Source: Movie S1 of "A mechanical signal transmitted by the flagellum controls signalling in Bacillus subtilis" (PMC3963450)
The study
The authors ask whether the state of the flagellum affects the DegS-DegU two-component signalling system of the bacterium Bacillus subtilis. They use mutants, induced proteins and an antibody against the flagellar filament protein Hag.

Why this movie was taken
It is the no-antibody control for the antibody experiment. Wild-type cells carrying a PdegU-lacZ reporter were grown in LB to an OD600 of 0.4, injected into a thin channel between slide and coverslip, and filmed 5 min after the start of the time course. Single panel, phase contrast, 40x objective, no fluorescence; the lacZ reporter is measured separately by enzyme assay and is not visible here. Playback is 5 frames per second; the real frame interval is not stated and no clock is printed. The red scale bar is 100 pixels; its length in µm is not given. Flagella are not labelled.

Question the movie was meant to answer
How do individual cells behave in liquid when no antibody has been added?

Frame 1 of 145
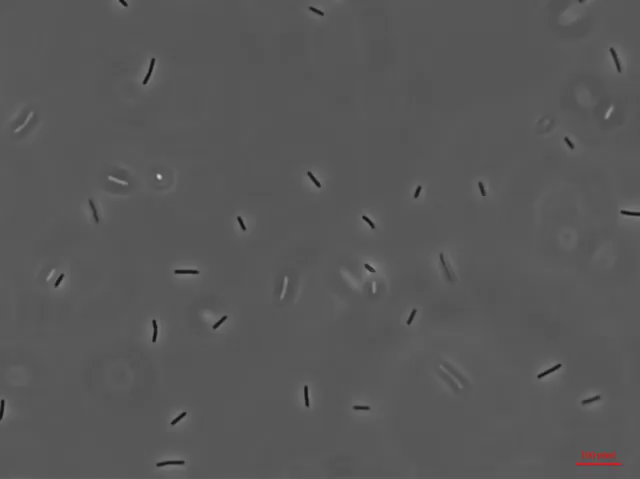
These are wild-type Bacillus subtilis rods, taken from LB while still growing (OD600 0.4) and suspended in a thin liquid channel. From other work, motile cells of this species carry many flagella over the cell body. Each filament is a helix of Hag protein turned by a membrane-embedded motor that is driven by ion flow. When the filaments rotate together as a bundle they push the cell into a run, and when motors reverse, the bundle loosens and the cell tumbles into a new heading. The study asks whether DegS-DegU senses the state of this machine. An antibody that binds Hag should hinder filament rotation, so this antibody-free sample shows the unhindered behaviour. Phase contrast shows cell bodies only, so flagella and DegU activity must go unseen.

At this moment the cells are well dispersed, without clumps, and point in many directions, so no flow is obviously aligning them. Sharp dark rods share the field with pale, blurred ones lying above or below focus, so the population occupies the depth of the liquid. Short rods are probably single cells; the longer, slightly bent ones are probably undivided pairs or short chains, as expected during growth. One frame cannot tell swimming from drifting or stuck cells.

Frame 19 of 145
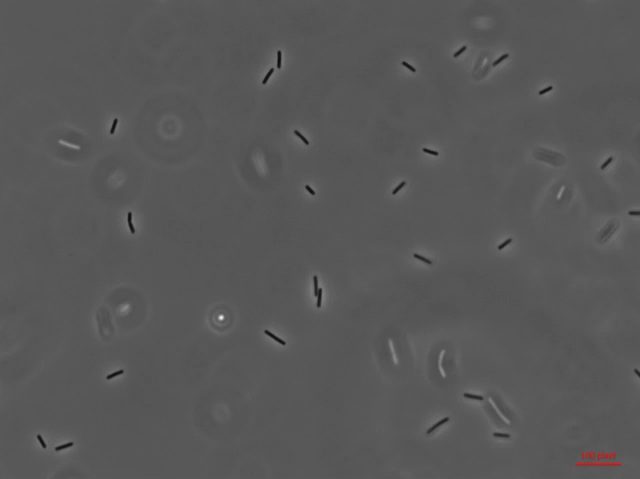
Most of these cells are swimming, which settles the question left open by the first frame. Neighbours travel several body lengths in different, even opposite, directions, each roughly along its own long axis, so bulk flow or diffusion cannot explain it. The traceable cells hold long, smooth runs without an obvious tumble, as expected if their unseen flagella stay bundled.

Many in-focus cells bend their paths gently clockwise. In other bacteria, such arcs arise near a surface, where body and bundle counter-rotate against the wall, so these cells probably swim close to the glass. A bent cell heading the other way shows its kink first on one side and then on the other, probably because its body rolls against the bundle's torque.

Swimming is three-dimensional: one short cell crosses near a longer one without sticking, then tips upright and ends as a bright end-on spot, so that earlier dot was probably an upright cell too. No clumps form, though two cells now pass flank to flank.

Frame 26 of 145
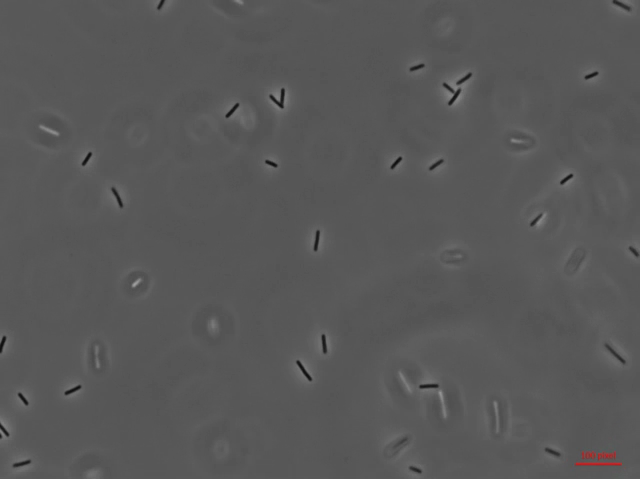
The cells keep swimming, and their close encounters do not make them stick. The pair that was flank to flank has separated: its two cells travelled similar distances in opposite directions, so each swims under its own power. A sharp rod also passed across a longer, out-of-focus cell and carried on, so such overlaps are probably crossings at different depths. Two cells now form a V after approaching from opposite sides, and three have met nearby; whether they part remains to be seen.

Motion is also vertical. The upright cell blurs while barely moving sideways, so it is probably swimming along the viewing axis, while another blurred cell comes into focus.

Some short rods rock between two tilts as they advance, probably because an off-axis flagellar bundle makes the body wobble. Several paths still bend clockwise, but one left-going cell swung the other way, so near-glass swimming cannot explain every turn; a brief loosening of its bundle is possible.

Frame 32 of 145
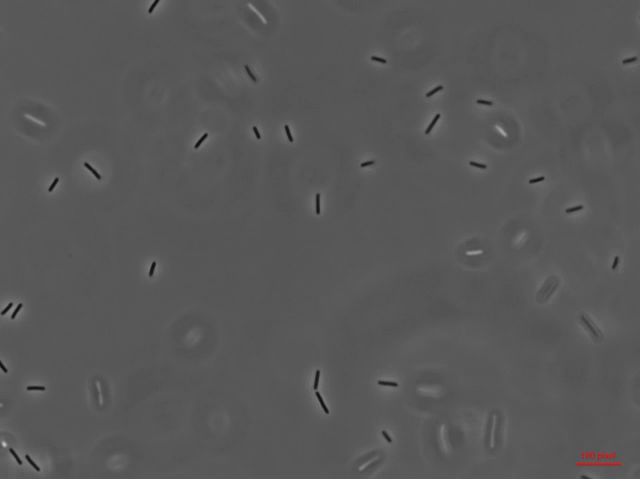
The cells keep passing one another freely, and one now shows what looks like a tumble. Near the edge of the field, a short rod moving along its axis slows, swings its body through a wide angle and leaves on a sharply different heading. That turn is too abrupt for a near-glass arc, so its flagellar bundle probably came apart and re-formed, the first good tumble candidate. Other cells still hold smooth runs.

The V opened as its members swam apart, and a third cell rose between them. In the trio, a short cell slipped past the other two and left in the opposite direction, so without antibody these contacts are passing. Two other rods, now nearly end to end, arrived separately and are not a dividing pair.

The previously upright cell has come into sharp focus and lies flatter, supporting vertical swimming. A different cell tips end-on and flat again while still advancing about one body length on an unchanged course, half as far as its in-focus neighbours; that fits a wobble or a swing in depth better than a tumble.

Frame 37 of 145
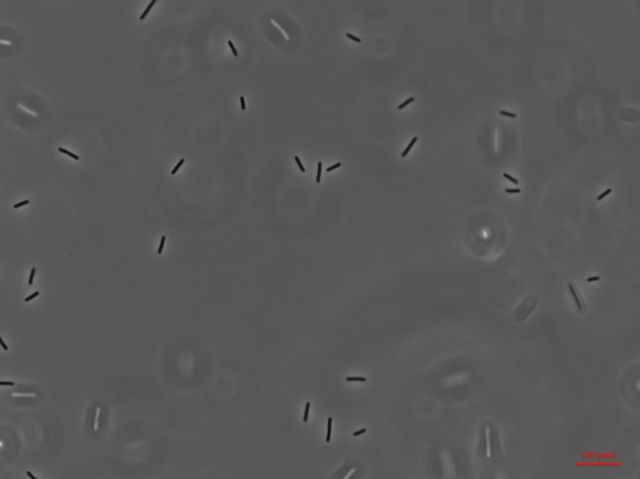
Swimming cells keep meeting and parting, so these encounters still look like chance crossings of self-propelled paths rather than clumping. The two nearly end-to-end rods are drawing apart: both swam the same general way, and the rear one crossed behind the other's tail to its far side, so their courses diverge. The parallel pair at the field's edge overlapped, then opened a gap and took different tilts. Three more rods have converged from three directions at similar speeds, about two body lengths each, and two others have met head-on, side by side; neither group has yet had time to part.

Steering varies between cells. One rod still curves clockwise, but a short one swung smoothly counterclockwise over several body lengths' worth of steady progress. That arc looks unlike an abrupt tumble; an uneven bundle or a different distance from the glass might cause it.

Out of focus, one cell rocks and tips end-on while another lies flatter and pivots almost in place, showing that cells reorient in depth too.

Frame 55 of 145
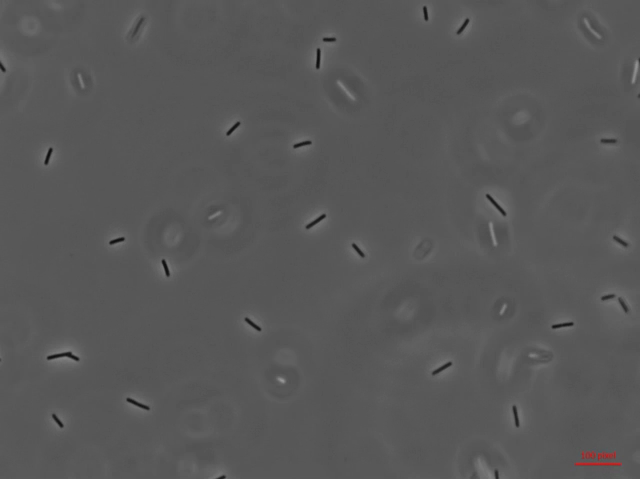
Cells that met have now dispersed, so these encounters stay brief without antibody. The central trio crossed and left in three directions, one up the field, one onward and down, and a third out of focus. The head-on pair also parted, one cell staying sharp while its partner faded out of the focal plane.

Swimming carries cells through the depth as readily as sideways. Beside the field's edge a long rod crossed a short one; as it swam on it sharpened, while the short cell blurred and then turned pale. This reversal of phase contrast marks a change of depth, not of the cell itself. A neighbour that rose into focus bent its heading clockwise as it did so, which fits the near-glass explanation, though one cell cannot prove it. Other pale cells ran steadily along their own axes, so being out of focus does not mean idle.

Two rods now form what could pass for one kinked cell, but they arrived separately; whether they part remains to be seen.

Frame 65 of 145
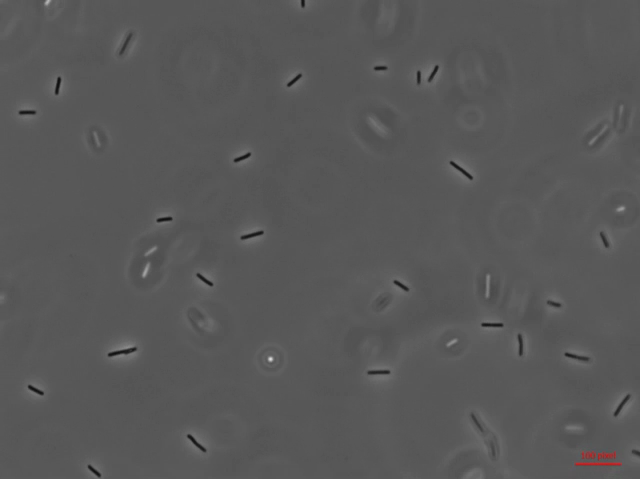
The cells keep swimming in many directions, mostly in smooth runs covering about three body lengths, but one close pairing now lasts. The two rods that looked like one kinked cell have travelled together, with the short one staying beside the long one's leading end. It swings from one side to the other, briefly showing a gap and losing focus, before lying almost along its partner. Contacts are therefore not always brief. Tangled flagella might link the two cells, with the short one carried around by the long cell's roll, but chance swimming side by side remains possible.

A pale, nearly upright cell drifts only slightly while its foreshortened body points first one way, then another, and ends end-on. This is probably a wobbling body swimming along the viewing axis, though repeated tumbling could look similar.

Nearby, one rod swims out of focus while a pale cell sharpens, and a short rod bends clockwise. Elsewhere, the long and short rods near the edge part on different headings.

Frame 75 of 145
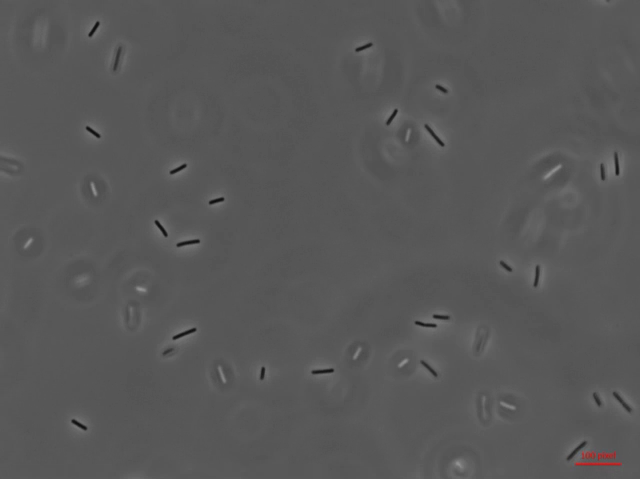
The lasting pair is now coming apart, which weakens the idea of a firm link through tangled flagella. The long cell swims on at a steady pace. The short one at first keeps up while swinging around, then slips back along its partner's flank, slows and is left behind the trailing end, going out of focus. Loose flagellar or hydrodynamic coupling may still have held it there for a while.

The end-on cell now tips over into a sharp short rod. Its bright spot first turned into a small dark ring with little sideways travel, so it probably rose or sank into the focal plane before reorienting.

Crossings still end in separation: two small rods meet, then one swims on sharply while the other turns pale at another depth. One encounter may redirect a cell, though: a short rod heading obliquely meets a longer oncoming rod and abruptly swings nearly parallel to it. Body contact could cause that, but so could a brief tumble. Elsewhere smooth runs continue, some bending clockwise.

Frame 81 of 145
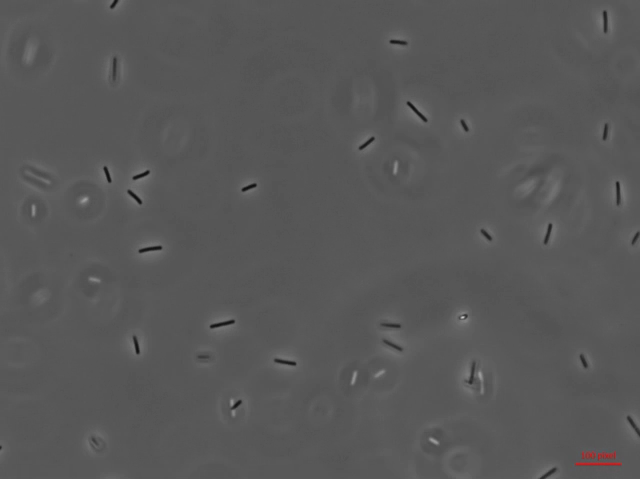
Reorientation now stands out. Beside a long rod that swims steadily away, the short cell that had swung parallel to it pivots steeply, then tips end-on. The second turn comes after the partner has gone, so continued body contact cannot explain it. The cell never stalls meanwhile: it keeps drifting one way, about one body length in all and at little more than half its neighbours' speed. A wide wobble around a poorly aligned bundle fits this at least as well as flagellar unbundling. Another short rod likewise swivels as it leaves focus.

The lasting pair is now clearly separate. The short member keeps swimming at nearly its former partner's pace on a diverging path, so its earlier slowing was not a lasting stop. The flank-to-flank pair near the edge also parts in opposite directions. Meanwhile the long rod leaving the reorienting cell draws alongside another rod that came on a separate path.

Elsewhere, two rods bend clockwise, while one rocks between shallow and steep tilts as it advances, consistent with body wobble. A sharp rod overlaps a pale one, probably at another depth, and three cells converge from different directions; whether this trio disperses remains to be seen.

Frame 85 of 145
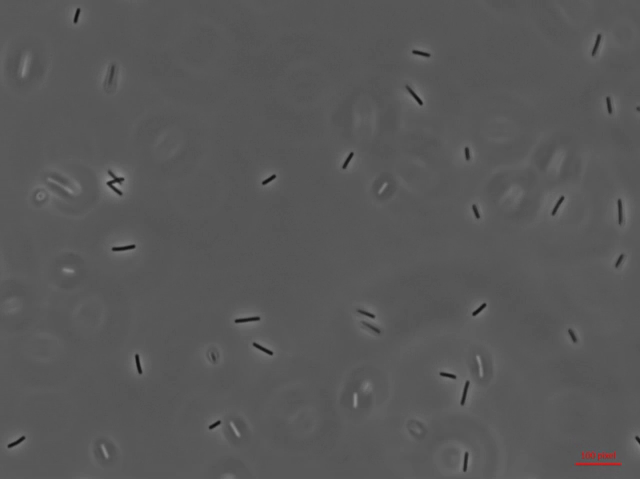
The cells keep swimming, and one now shows that turning the body need not mean stopping to choose a new heading. The short rod that had tipped end-on lies flat, tips nearly end-on again, then flattens and swings once more, all while advancing slowly on a nearly steady course. A single tumble should end in a new run, whereas repeated swings with steady drift suggest a very wide wobble around a poorly aligned bundle. Simulations of B. subtilis-like cells do give large wobble angles when the filaments do not gather into one or two bundles (PMC7940165). Brief, repeated unbundling remains possible.

Sharp and pale cells that overlapped have separated without sticking. In one group, a long rod, a pale cell and a short rod, which sharpened as it emerged, left in three directions. The two rods that had drawn alongside each other now swim side by side, nearly touch, then open a narrow gap again, so they are parallel swimmers but not visibly joined.

The converging trio now overlaps in a zigzag. All three arrived separately, and whether they disperse is still open. Several other runs still bend clockwise.

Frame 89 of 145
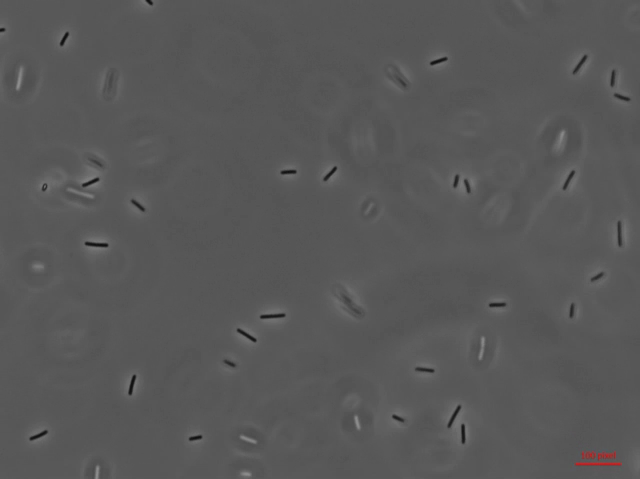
The converging trio has dispersed, so even a three-cell overlap in this antibody-free sample did not become a clump. One short cell slips away first, heading steadily down and away; a second leaves the opposite way and now overlaps a long pale cell, probably at another depth; the third blurs as it swims off.

One slow, short rod goes on swinging from steep to nearly level and partly back while drifting steadily one way and sharpening. This again favours a wide body wobble around an off-axis bundle over a tumble, since its travel direction holds.

The side-by-side swimmers keep the same course but close their gap, overlapping as both lose focus. They may be hydrodynamically or loosely flagella-coupled, or simply stacked in depth. Two other pairs, approaching head-on, have just met.

Several sharp rods still bend clockwise, whichever way they swim, consistent with near-glass swimming. A nearly upright cell turns from a bright to a dark ring with little sideways travel, so it is changing depth.

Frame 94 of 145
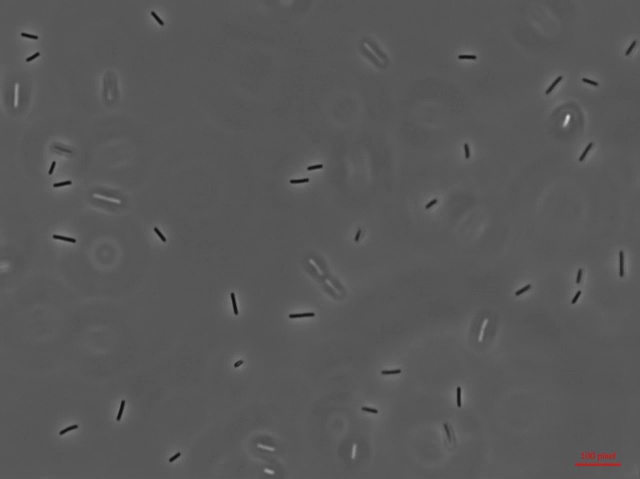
Near-misses keep resolving, so these swimming cells still show no tendency to stick without antibody. The two pairs that had met head-on pass each other and part. In one, both cells stay sharp and one bends clockwise as it leaves; in the other, one member fades out of focus. Two cells farther out briefly form a Y, then cross and separate, and in mid-field two rods slide past flank to flank in opposite directions. The sharp rod overlapping a long pale cell also leaves it, swimming the other way.

The upright ring-like cell tips into a sharp short rod and swims off, so its upright posture was temporary. Another short rod shrinks to an end-on spot and re-emerges with the opposite tilt while barely advancing; a wide wobble, or a tumble in depth, could do this.

The two side-by-side swimmers leave focus together: they merge into one blurred body, which then turns pale and resolves into two segments nearly end to end. They reached each other on separate paths, so this is not an undivided chain. Two cells that share a course and change depth together might be loosely coupled through flow or flagella, though a chance shared heading remains possible.

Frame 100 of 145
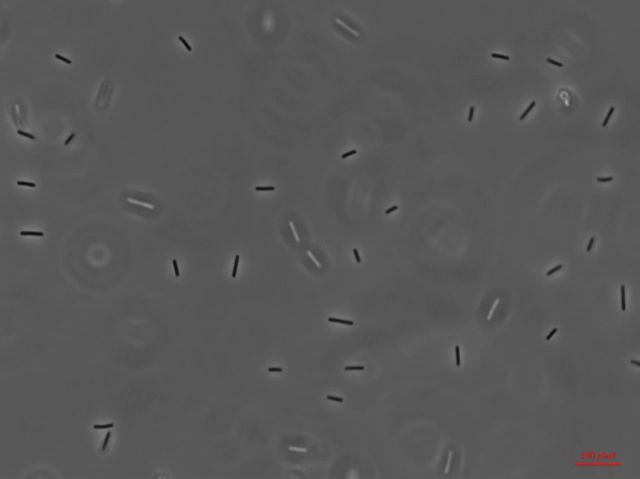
The cells keep running, and the paired pale segments now show plainly as two cells swimming in tandem. They advance together at similar speed, but a clearer gap opens and their tilts diverge. Since they had met from separate paths, they are companions on a shared course rather than newly divided sisters, and the opening gap argues against a firm link.

Several bodies rock while their travel holds, supporting wobble around an off-axis bundle. One short rod alternates between shallow and steep tilts; a bent rod shows its curve, then looks straight, as a rolling body would. A pale cell lengthens, foreshortens and becomes a ring while moving steadily one way, so it pitches in depth without stopping.

The sharp cells that turn, whether leftward, rightward or up the field, mostly bend clockwise; this shared sense suggests they swim near the same glass wall.

The central flank-to-flank pair and another close pair have parted in opposite directions. Two cells have just met near a corner, with the outcome still open.

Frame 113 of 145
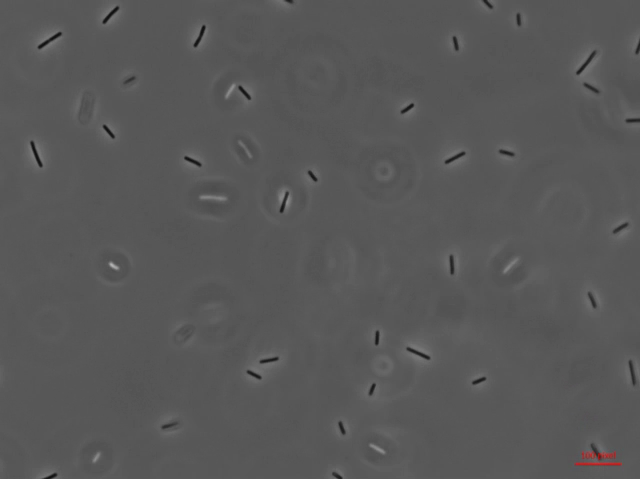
The tandem swimmers now part, as expected of two independent cells that had met by chance. The distance between their centres widens steadily to about twice its earlier value as their courses diverge, so whatever kept them together was loose. A long sharp rod swimming up from below now overlaps the trailing one, apparently at another depth, with the outcome still open.

Near-glass steering stays consistent: one short cell turns smoothly from leftward to upward, another from rightward to downward, both clockwise and without pausing, so these are arcs rather than tumbles. The corner pair has separated; one member bends clockwise, but the other curves slightly the opposite way as it starts to lose focus, perhaps leaving the wall's influence.

Depth swimming also continues. A descending short rod swings its heading while fading from focus, whereas a pale ring tips into a bright rod with little sideways travel. At upper left, two short cells cross over a blurred one and swim on, again without sticking.

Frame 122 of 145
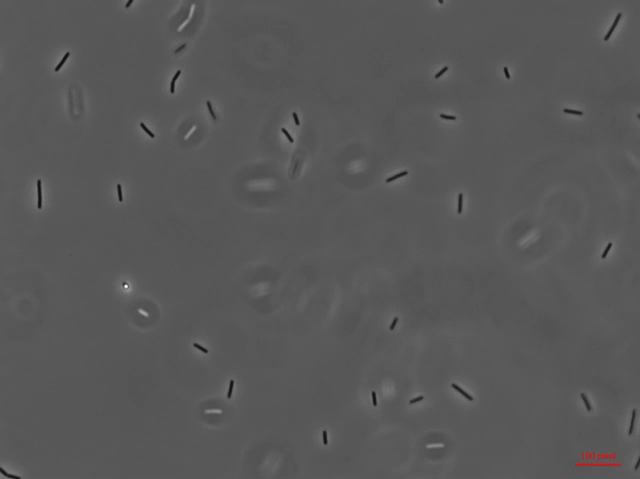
The cells still swim independently, and even near-contact leaves their speed unchanged. Two short rods meet head-on, lie flank to flank for an instant, then part in opposite directions at nearly equal, steady speeds, so neither visible braking nor sticking accompanies the pass. Two rods near the field's edge pass in the same way.

One V-shaped meeting may have involved steering. One member holds its course, while the other bends smoothly counterclockwise from leftward to downward as they meet and part. Contact or flow between them could deflect it, but an uneven bundle could too. This in-focus turn is another exception to the mainly clockwise arcs.

The rod that overlapped the tandem's trailing cell swings to the opposite tilt and back while creeping steadily upward, again favouring wobble over a tumble. The pale cell pulls ahead and both blur, so their overlap was temporary. Elsewhere, a pale short cell becomes a ring, a sharp rod and then an end-on spot with little sideways travel, combining depth swimming with pitching.

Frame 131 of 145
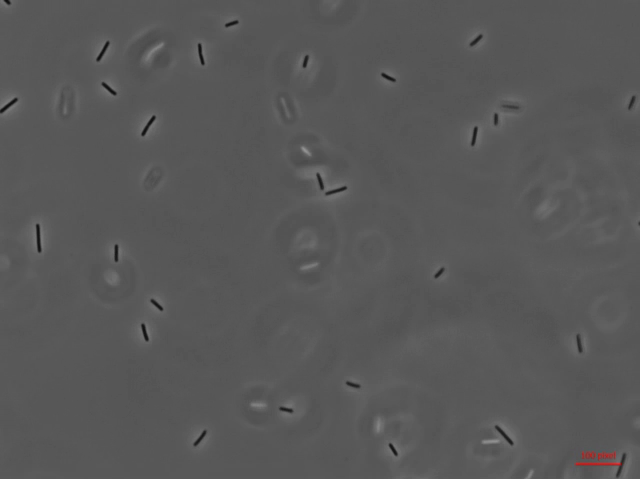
The cells still swim without clumping, and one bent rod now shows body rotation especially well. As it advances steadily down the field, its kink flips repeatedly between two mirrored shapes, with nearly straight views between. A rigid bent body rolling about its swimming axis would look like this, probably counter-rotating against its unseen flagellar bundle; the sampling is too coarse to give a roll rate.

The end-on cell tips flat almost at once and swims down, crossing a pale cell that fades as it leaves the opposite way, so its upright pose was transient.

One short rod low in the field creeps upward, swings counterclockwise through a large angle and leaves leftward much faster. Slowing, turning and resuming a run makes it a good tumble candidate, though tilting in depth could hide some of its speed. Three other sharp cells bend clockwise more smoothly. One now nearly touches a long oncoming rod, and another trio is converging; both outcomes remain open.

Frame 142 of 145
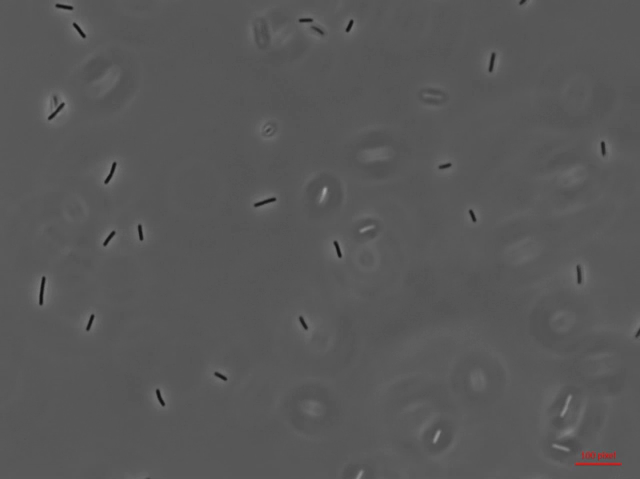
Two meetings left open now resolve, keeping this no-antibody sample one of free swimmers rather than a clumping population. The nearly touching rods cross as a sharp X and separate on their original courses, one above the other within the focal depth. The converging trio also disperses: the long rod swims up, the pale cell left, and the third bends clockwise from downward to leftward. Several other sharp cells bend clockwise too, still favouring near-glass swimming.

Two cells contrast wobble with steering. Near the edge, a short rod swings between nearly level and upright while drifting steadily one way, probably around an off-axis bundle. Farther in, another snaps upright and changes course counterclockwise, with only slight slowing; part of its bundle may have briefly come apart, but no flagellum is visible to confirm it.

Swimming in depth continues as one pale cell sharpens, another shrinks toward an end-on ring, and two out-of-focus cells meet in a V and part.

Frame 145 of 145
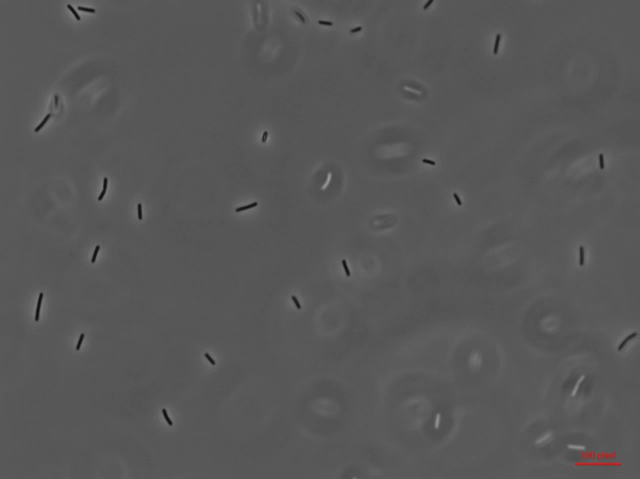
The cells still swim individually as the movie ends. Two rods near the corner cross through a brief V without slowing, and a sharp short rod slides past a blurred one in the opposite direction. Among the pale cells, the former V's neighbours move off on separate courses.

Body rotation remains the best sign of working motors: two bent rods heading down the field straighten and kink again while advancing steadily, and the lower one passes through its mirror shape. That fits bodies rolling against bundle torque. A left-going short rod curves smoothly upward, another clockwise arc. Depth swimming continues too: one pale cell sharpens as another fades to an outline, and the ring-like cell tips into a short rod with little sideways travel.

Without antibody, then, these cells make mostly smooth runs, with few convincing tumbles and no lasting clumps. This is the baseline for judging antibody against Hag; flagella and DegS-DegU activity remain unseen, and absolute speeds cannot be given.

